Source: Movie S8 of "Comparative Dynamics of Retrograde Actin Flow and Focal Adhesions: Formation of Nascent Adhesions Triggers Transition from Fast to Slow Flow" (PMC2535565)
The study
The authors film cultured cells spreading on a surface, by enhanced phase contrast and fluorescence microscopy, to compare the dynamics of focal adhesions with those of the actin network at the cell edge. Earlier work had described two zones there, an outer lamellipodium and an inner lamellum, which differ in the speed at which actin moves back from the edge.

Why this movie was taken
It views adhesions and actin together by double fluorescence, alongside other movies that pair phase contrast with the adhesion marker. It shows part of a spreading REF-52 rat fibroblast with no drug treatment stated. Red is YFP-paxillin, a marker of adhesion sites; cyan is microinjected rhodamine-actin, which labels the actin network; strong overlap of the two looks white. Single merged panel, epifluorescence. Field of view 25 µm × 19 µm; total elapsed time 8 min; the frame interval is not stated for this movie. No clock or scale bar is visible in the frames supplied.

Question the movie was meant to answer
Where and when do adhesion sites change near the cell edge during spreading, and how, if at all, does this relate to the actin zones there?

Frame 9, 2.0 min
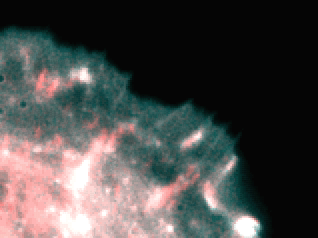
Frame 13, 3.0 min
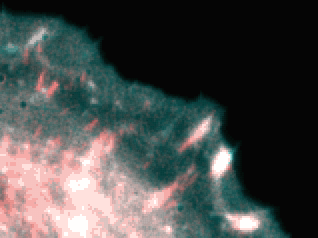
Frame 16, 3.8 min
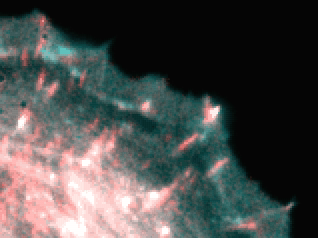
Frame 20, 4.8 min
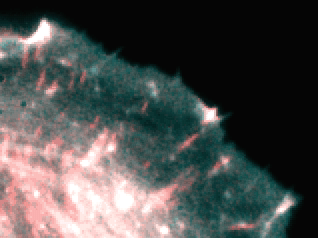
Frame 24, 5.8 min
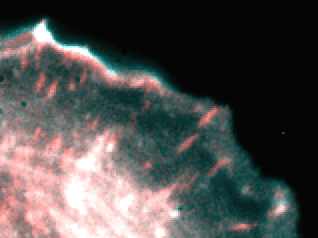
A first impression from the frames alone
Contacts are laid down in series at two separate corners, each step following a fold, with similar spacing. Seen: on the bars' axis a fold gathers and relaxes (2.5-3.5 min), leaving the inner bar. A second fold (3.8-4.8 min) then clears to show the corner bar about 2.6 µm farther out. The far corner repeats this. A large fold (2.0-3.0 min) flattens to a fixed paxillin streak by 3.5 min, a new fold gathers farther out (4.2-5.5 min), and an outer paxillin contact remains there from about 5.8-6.0 min, roughly 3 µm from the first. The notes treat the series as a feature of one microspike axis. A second case that did not visibly begin on a microspike weakens templating by an actin bundle and favours a cycle of protrude, fold, grip and advance. Known: in other spreading cells, periodic edge contraction has been linked to rows of new contacts. Inference: step length may be set by how far the sheet advances before it buckles against its last grip. Two cases are few, and thickness can hide earlier contacts.

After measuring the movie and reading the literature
No edge contact clearly waits for a fold
At the edge of this spreading cell, adhesion contacts do appear one ahead of another about 2.5 to 3 micrometres apart, but at none of nine sites checked did a contact clearly follow a fold of the edge, and at two it clearly came first.

A spreading fibroblast pushes out a thin sheet, grips the surface and pushes again. The first reader saw contacts laid down in series at two corners, each after a fold of the edge, with similar spacing, and suggested that buckling sets the step.

The serial contacts are real. Both pairs are stationary paxillin streaks, 2.5 µm and 2.8-3.1 µm apart depending on the method, in a movie with almost no drift.

The order is not as described. In nine sites that could be followed across three movies, none was clearly fold-first. Two were clearly contact-first: the inner bar, paxillin-rich at 1.5-2.0 min before its fold, and narrowly one site in S6. The corner bar leads by one frame, which is within the channel lag. At four sites contact and first thickening appear together: far outer, mid bar, S7 and the second S6 site. Two are unresolved, and one of these, the top-left outer contact, may be fold-first. The red channel is held over about one time in three and large folds saturate, so the clearing of a fold can make an existing contact look new. Sites were chosen by eye, so these counts are not rates.

Several results went against a strict contact-first view as well. The mid bar becomes clear only as its fold gathers, and in one S6 box the dark signal rises before the red count. I therefore claim only that a fold need not come first.

The reader's statement that the far corner had no microspike is wrong: a spike shows at frame 12 and a rib with a spike at frames 15-19. Folding was also not sufficient. The mid bar gained no large outer partner, and the S7 site kept ruffling without a further contact in view.

A preferred step cannot be tested with two pairs. Outward neighbours of 16 segmented streaks range from 0.72 to 5.64 µm, though streak types are mixed.

The source paper reports the cycle: new contacts in the fast-flow zone, material accumulating within seconds, possible ruffling, then advance. It found no correlation between retraction and new contacts. Hu et al. (PMC4167701) report maturation of filopodia adhesions with local cycles of advance and retraction. Only the spacing of two pairs is left unreported, as far as I read.

Seen: serial contacts and their timing. Untested: whether contacts cause folds, or folds help contacts grow. I put contact before or with thickening at 65%, and fold-first stepping at about 12%.

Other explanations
1. Fold-first stepping, the first reader's view (about 12%). For: streaks are clearest when folds clear, and top-left outer may be a case. Against: 0 of 9 clearly fold-first and 2 of 9 clearly contact-first. A bright saturated fold hides red contrast, so clearing can make an existing contact look new.

2. Templating by a radial actin rib or microspike (about 35% as a contributor, compatible with the best explanation). For: ribs at 2 of 2 corners, the bars' axis at frames 3-6 and the far corner at frames 12 and 15-19. Against: the far rib becomes an oblique ridge that may itself be a fold edge; other sites were not scored for ribs.

3. Thickness or saturation artefact. Unlikely for the streaks (about 5%), which keep about 2-3 times background red/cyan after folds clear. Quite possible for individual orderings, since red is held and folds saturate.

4. Step length set by buckling (about 5%). For: 2.5 and 2.8-3.1 µm are alike. Against: n=2, and 16 segmented streaks give 0.72-5.64 µm. That segmentation mixes small, old and lateral streaks, so it is a weak test.

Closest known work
Nearest: PMC2535565, the source (opened). Same: stepwise contacts with ruffling at new sites and a repeating protrusion cycle. Differs: contact first or simultaneous, no link of new contacts to retraction. Left as new: only the 2.5-3.1 µm spacing of two pairs, which is not established as a rule.

PMC4167701 (Hu et al. 2014, passages opened). Same: rat embryonic fibroblasts, adhesions on filopodia shafts mature where the lamellipodium cycles through advance and retraction; on soft gels they locally reduce ruffling. Differs: beta3-integrin, maturation rather than placement, no fixed step in the passages read.

PMC5219974 (Giannone et al. 2007): tried, not in the open collection, so not checked. Cited by the papers above for contraction cycles and adhesion sites.

PMC8553091: opening of abstract only, a clutch model with arcs and microspikes.

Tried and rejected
Fold-first order: 0 of 9 clearly so; not excluded at far inner and top-left outer.
My first wording, that contacts come before folds: narrowed, since only 2 of 9 are clear, and 2 of the 3 S6/S7 contacts appear together with first thickening at the 20 s red interval.
No microspike at the far corner: rejected.
Drift: rejected. Channel lag: real, handled with the ±1 frame index.
Third series at top left: 10 to 3 is 2.28 µm; an earlier bright band at frames 13-15 and a later saturated fold prevent a clean order.
Regular spacing: range 0.72-5.64 µm, weak test.
Not run: many corners, flow speed around each contact, TIRF or a volume marker, myosin inhibition. The last two cannot be run on this movie.

